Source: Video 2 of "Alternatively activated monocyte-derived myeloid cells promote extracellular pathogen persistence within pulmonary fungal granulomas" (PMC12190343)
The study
The authors infect mice through the nose with Δgcs1, a C. neoformans mutant (KN99α background) that causes a chronic lung infection with granulomas, and examine which immune cells and signals affect how well the lung clears the fungus.

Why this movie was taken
It is live imaging of a thick lung slice, used alongside flow cytometry to look at yeast and host cells together. The lung was taken 70 days post infection (dpi), inflated with agarose, cut into 300–350 µm sections, stained with fluorescent antibodies, rested 12 h and filmed by confocal microscopy at 37 °C. Red: Δgcs1 yeast (mCherry reporter). Cyan: CD11b, a myeloid cell marker. Blue: CD3, a T cell marker. The exact mouse genotype is not stated for this movie. One panel, after a title card; white boxes are drawn by the authors. Scale bar 30 µm; the printed clock, apparently h:min:s, reads 1:31:38 in the last frame. Frame interval is not stated.

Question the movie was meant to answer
Where are the yeasts relative to the CD11b+ cells, and how do the two interact over time?

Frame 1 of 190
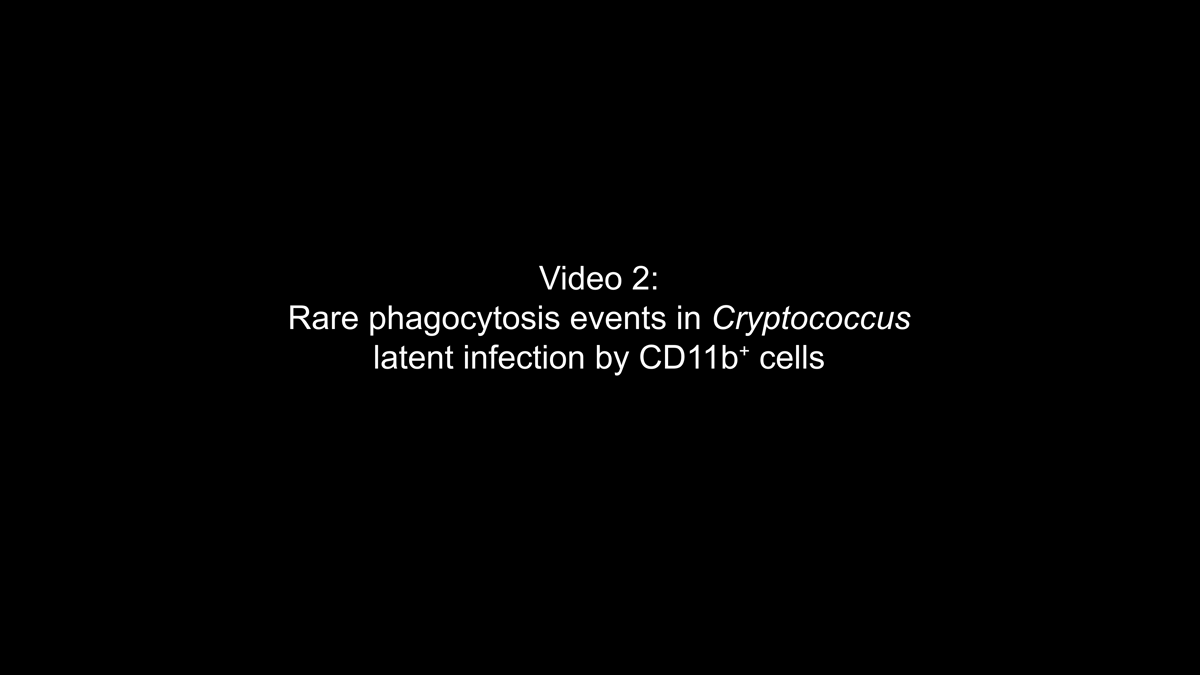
The system is a mouse lung with a chronic Δgcs1 *Cryptococcus* infection, sampled weeks after inoculation (given as 70 days), in which host cells contain the yeast but have not eliminated it. Gcs1 makes the membrane lipid glucosylceramide. In earlier work, yeast lacking it grew poorly at the neutral pH and 5% CO2 of the airspaces but could still grow at the low pH of the phagolysosome (PMC3024982), so being engulfed may shelter this mutant as well as threaten it.

CD11b is one chain of complement receptor 3, which binds complement-coated particles. It marks monocytes, recruited macrophages, neutrophils and some dendritic cells, so the label alone will not identify the phagocyte. The yeast's polysaccharide capsule normally hinders uptake. CD3+ T cells can activate macrophages through cytokines such as IFN-γ, helping to organise granulomas and promote killing.

The slice keeps local tissue architecture but has no blood flow, so the movie can test only how cells already in the lung touch, engulf or ignore yeast. mCherry locates the fungus but does not by itself show whether it is alive.

No tissue is visible yet, so its starting state cannot be read. The title card announces "rare phagocytosis events" by CD11b+ cells in "latent infection"; that is the authors' interpretation, still to be checked against the cells.

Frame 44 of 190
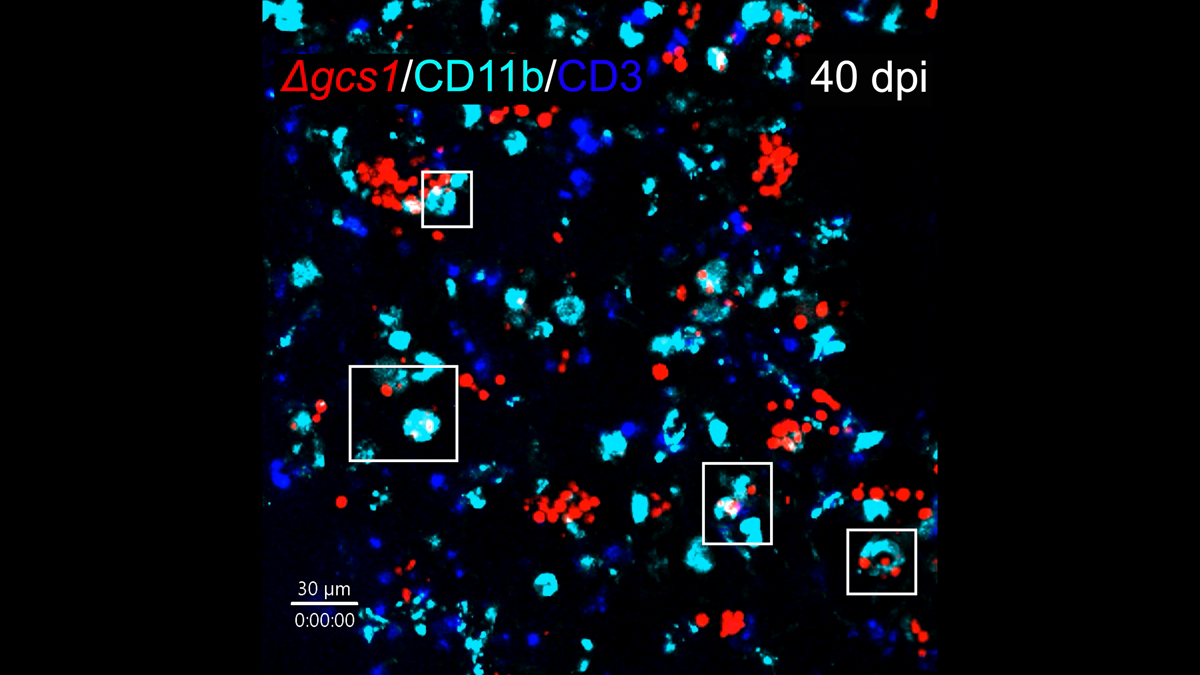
At the start of live recording, labelled 40 dpi, the yeast persists mostly outside CD11b+ cells, although both share the same tissue. Only about a tenth of the yeast area carries CD11b signal. Many Δgcs1 cells sit in tight clusters about 20–30 µm across with only a little CD11b at their edges. Such clusters could be daughters that stayed together after budding, or yeast packed inside macrophages with little CD11b; resident alveolar macrophages normally express little, so CD11b-negative does not mean extracellular.

A minority of yeasts overlap CD11b+ cells. In the lower-right boxed cell, one yeast sits inside a dark centre, with strong CD11b arched over it, only a thin rim beneath, and two more yeasts at the cell's margin. The dark halo could be the unlabelled capsule or a roomy vacuole, so the cell may be a phagocytic cup or may already have taken the yeast in. One time point cannot separate uptake from cells lying at different depths.

CD3+ T cells are scattered, some touching CD11b+ cells, without an obvious cuff around the clusters.

The 40 dpi label means the 70 days given for the sampled lung does not describe this tissue.

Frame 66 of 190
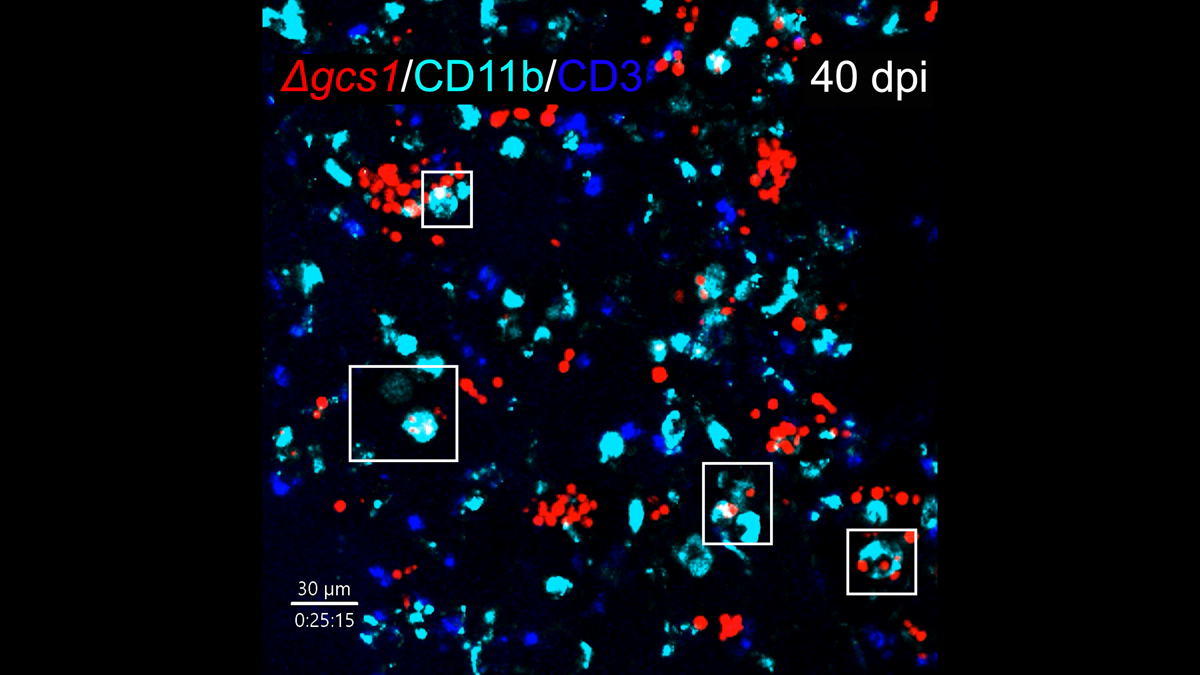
Over 25 minutes the CD11b+ cells crawl and reshape while most Δgcs1 clusters hold their position, so yeast-host contact depends mainly on host cells moving. The near-static clusters fit yeast held in matrix or in sedentary phagocytes. Too little time has passed to judge budding.

At the edge of the upper-left cluster, the boxed CD11b+ cell takes on more yeast overlap from about 10 minutes, nearly doubling from 16 to 30 µm² by 14 minutes. That fits binding or early uptake. In the large box, a dim CD11b+ cell and the yeast on it disappear by 7 minutes. The cell returns with yeasts at its lower edge by 14 minutes, presses them against its brighter neighbour from 16 to 22 minutes, then is seen without them. The neighbour held its own overlapping yeast throughout, with no clear gain. Handover is possible, but a cell carrying cargo through the focal plane fits better.

In the lower-right cell, CD11b strengthens beneath the central yeast, making its ring more complete, while the dark halo stays clear and the yeasts barely move. Phagocytic cups usually close within minutes, so a yeast-laden cell or very slow uptake now seems likelier than a fresh cup.

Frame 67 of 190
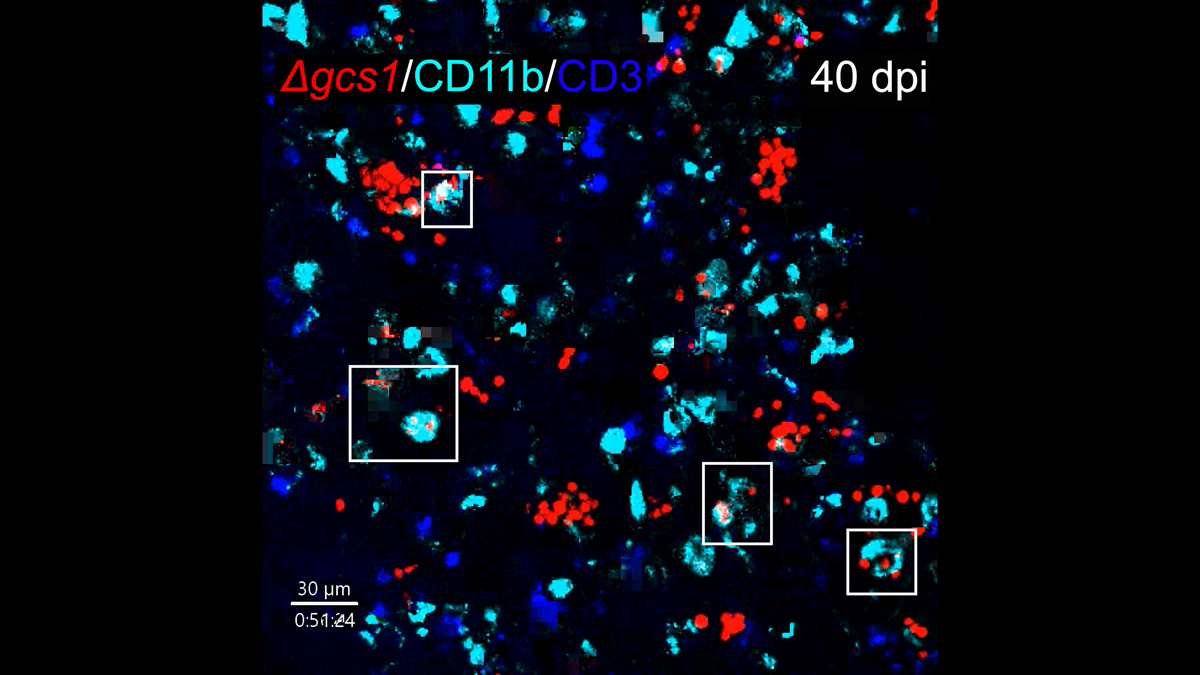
The phagocytes and yeast keep the arrangement they had a minute earlier, so nothing in the tissue is shown to change here. This frame is corrupted: its printed time reads far too late for a one-frame step, and blocky patches erase parts of cells. The apparent loss of the bright, crescent-shaped CD11b+ cell in the lower-middle box and the streaky yeast signal by the dim cell in the large box both fall in damaged areas. Neither can be read as a phagocyte leaving or a new encounter.

Where the picture is sound, the cell beside the crescent still overlaps yeast, the lower-right cell holds its yeasts in nearly the same places, and overlap persists at the edge of the upper-left cluster. These agree with attached or internalised yeast, but one further minute adds little weight.

The main Δgcs1 clusters are unchanged. One T cell still touches the same round CD11b+ cell, as it has since the start, possibly a lasting contact, though signalling cannot be seen.

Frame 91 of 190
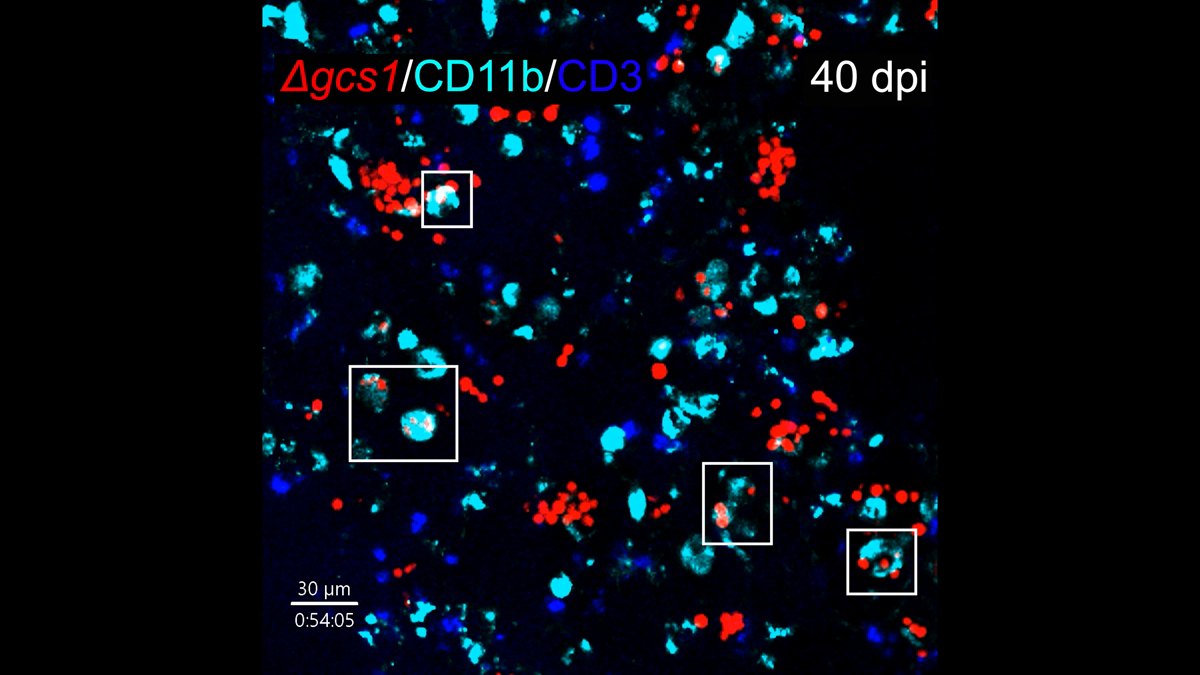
One phagocyte takes on more yeast during these 28 minutes, while the other CD11b+ cells mostly keep probing and carrying what they had. At the edge of the upper-left cluster, yeast overlap in the boxed cell grows from about 26 to 45 µm², spreading from its rim toward its middle, and CD11b now caps the face of a second yeast. Together with the earlier rise, this is the strongest case for uptake so far, although a phagocyte sliding over yeast could look the same in one plane.

In the lower-middle box, the crescent-shaped cell stays beside its yeast-bearing neighbour until about 50 minutes, then dwindles to a trace by 54. CD11b thins around the neighbour's two yeasts until they stand out with only weak signal. The phagocyte may be sliding off or out of focus; expulsion of live yeast, known from *Cryptococcus*-infected macrophages (PMC2920849), is possible but not shown.

In the large box, the dim cell lacks yeast near 31 minutes, shows one at about 33, and carries several from 40 minutes onward. It probably tilted or rose into focus with its cargo rather than engulfing it.

The big clusters and the T cell–CD11b+ pair persist, showing slow clearance and a durable contact.

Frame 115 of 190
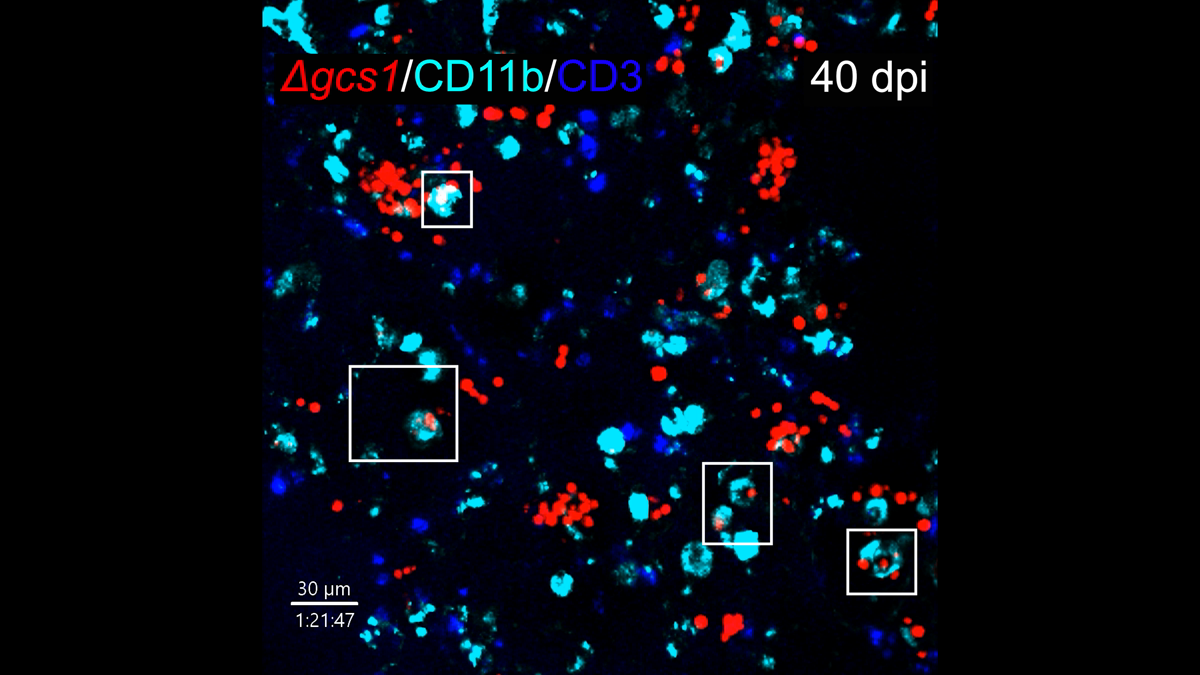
The CD11b+ cells move with yeast aboard, and these excursions explain more of the changing contacts than new uptake does. In the lower-middle box, CD11b signal returns around the exposed yeasts by about 1:03. The yeasts then almost vanish from 1:17 to 1:19 while their phagocyte dims to a smaller patch, and both recover by 1:22. That weakens the case for expulsion; a cell carrying its cargo through the focal plane fits better. A bright CD11b+ cell also reappears beside them at 1:04, close to where the crescent-shaped cell was lost, so that cell probably left and re-entered the plane.

In the large box, the dim yeast-bearing cell fades, returns and settles next to its brighter neighbour by 1:12. Cell and yeast fade together by 1:17. From 1:20 dim signal and extra yeast overlie the bright cell, so the loaded cell has probably slid across it. Handover is possible, but no yeast can be followed from one to the other.

The cell at the upper-left cluster keeps its enlarged overlap, and a second, separate spot of yeast signal appears deep within it from about 1:08. The lower-right cell keeps its yeasts and the large clusters stay intact. The T cell–CD11b+ pair persists although other T cells change position.

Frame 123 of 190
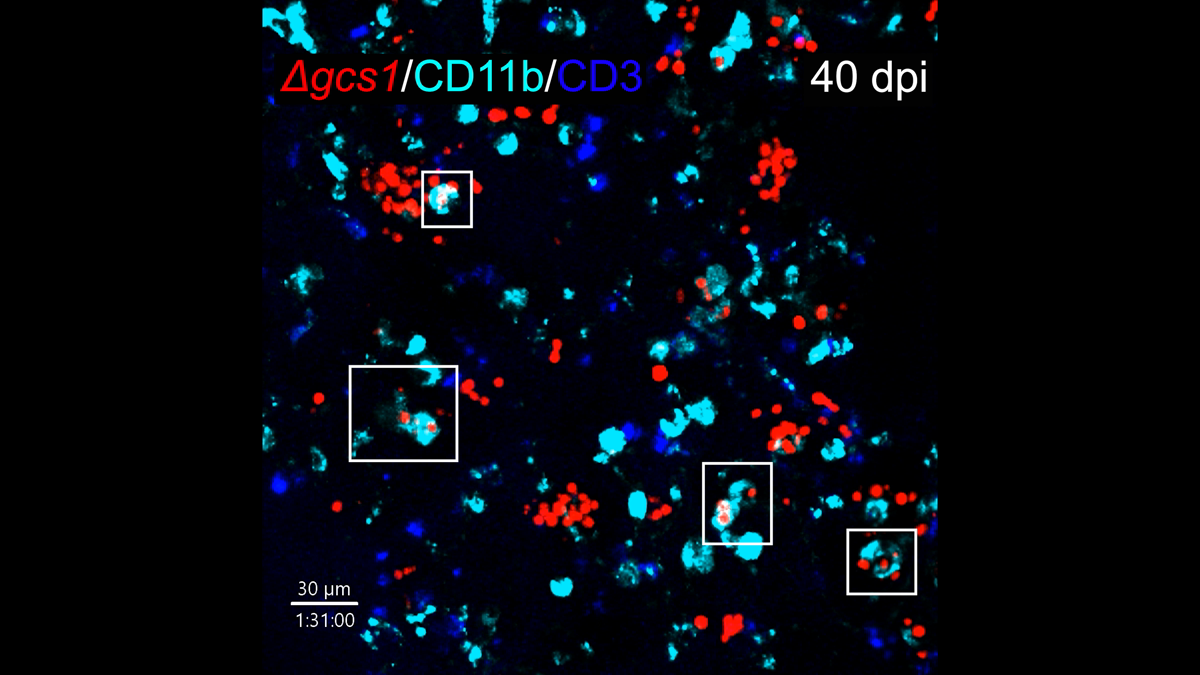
T cells are still patrolling this tissue, and contacts between phagocytes are being renewed while the bulk of the yeast goes untouched. What looks like one CD3+ cell crawls about 50 µm in nine minutes, pausing from about 1:26 to 1:29 as it overlaps a lone yeast, then moving on to the CD11b+ cell at the upper edge of the large box. That net speed, 5–6 µm/min, suits a searching T cell. T cells recognise peptides on host cells rather than intact yeast, so this is probably a passing encounter.

In that box, the dim CD11b+ cell draws out from across its bright neighbour from about 1:24 and takes one large yeast with it, while another stays at the far side of the bright cell. The dim cell had arrived with yeast of its own, so it is probably leaving with its own cargo; handover from bright to dim cannot be excluded because the two overlapped.

In the lower-middle box, CD11b brightens around two yeasts, further weakening expulsion, and from about 1:29 a neighbouring CD11b+ cell extends to touch their carrier. The clusters and the lower-right cell's cargo persist.

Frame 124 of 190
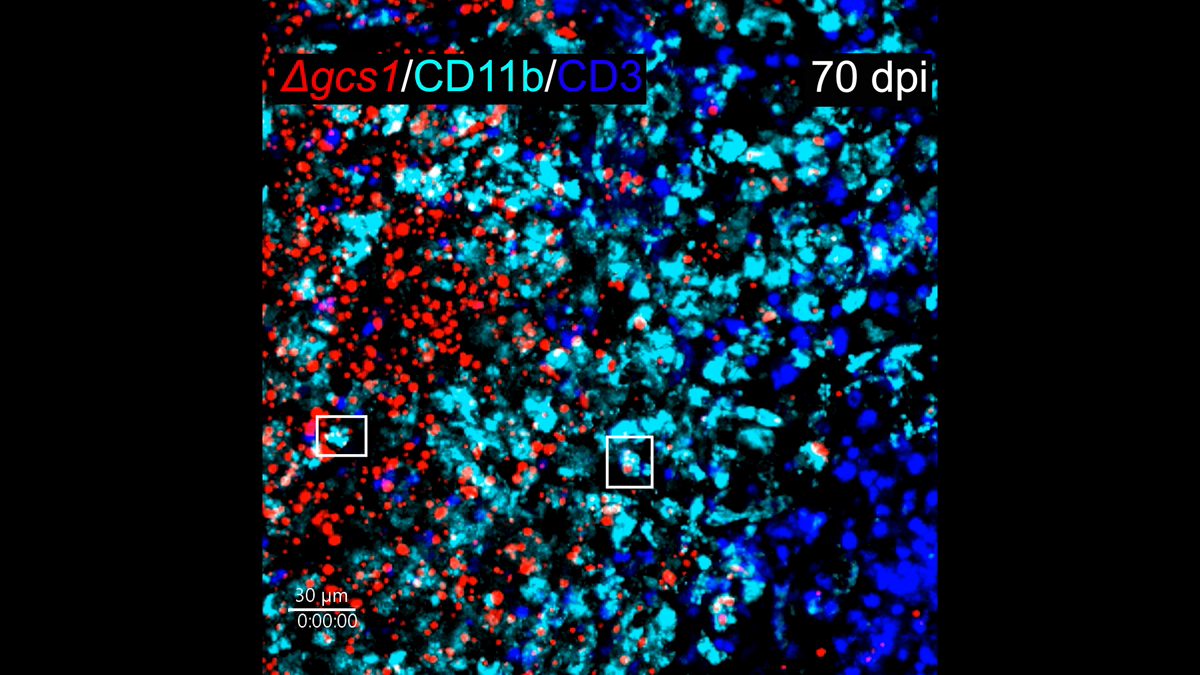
A second recording begins here, of a different field labelled 70 dpi, and this tissue is organised like a granuloma. Densely scattered yeasts fill one side, a broad belt of crowded CD11b+ cells borders and infiltrates them, and CD3+ T cells pack the far side, where few yeasts lie. In other granulomas, phagocytes contain the microbe while surrounding T cells supply activating cytokines such as IFN-γ, which could explain this layering. At 40 dpi the T cells were sparse, with no such zone.

Yeast nevertheless remains abundant, much of it without overlapping CD11b, so recruitment has not meant clearance here. CD11b covers about 22% of the yeast area, scarcely more than the 19% expected if the two labels were shifted at random across so crowded a field. Both boxed CD11b+ cells overlap yeast signal, but overlap alone is therefore weak evidence of contact. One field per time point, perhaps from different mice, cannot prove progression from 40 to 70 days.

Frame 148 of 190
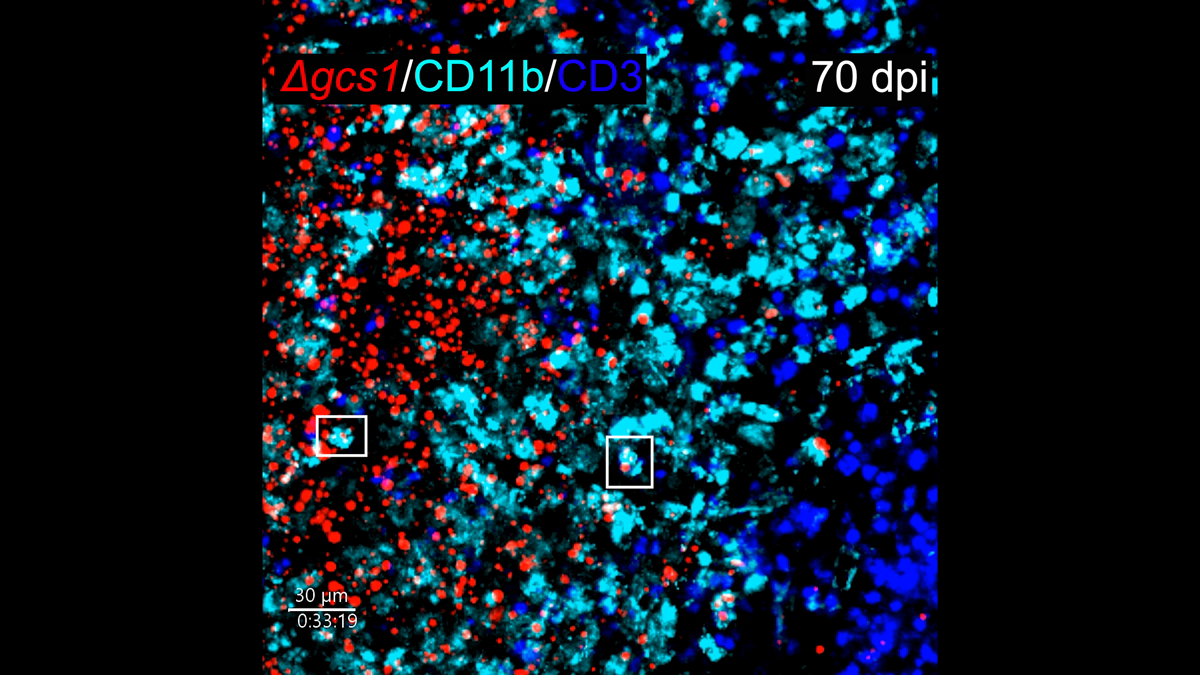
The granuloma-like tissue keeps its zones over 33 minutes, but individual phagocytes are working on yeast within them. In the yeast-rich side, a small spot of yeast signal lies exposed at the edge of the boxed CD11b+ cell until about 28 minutes; the CD11b margin then advances roughly 2 µm past it and encloses it by about 32. That is the most uptake-like change so far, though a shift in depth could imitate it.

Away from the boxes, two free yeasts are drawn 6–7 µm to the edge of a dim CD11b+ cell while nearby yeasts stay put. Near the upper edge of the T cell side, another yeast shifts about 5 µm and gains CD11b overlap. In the central box, the phagocyte keeps a large yeast at its lower edge and smaller spots above it, and a neighbouring CD11b+ fragment joins it by 17 minutes. Another CD11b+ cell near the T cell zone stays capped by yeast throughout, which fits stable attachment or retained cargo.

Most T cells shift little; none that could be tracked exceeded about 1.2 µm/min, unlike the roaming cell at 40 dpi. Crowding, adhesion or local antigen recognition could hold them, but poorer slice health could also slow them.

The yeast-rich area does not visibly thin. Killing inside cells would be invisible while mCherry persists.

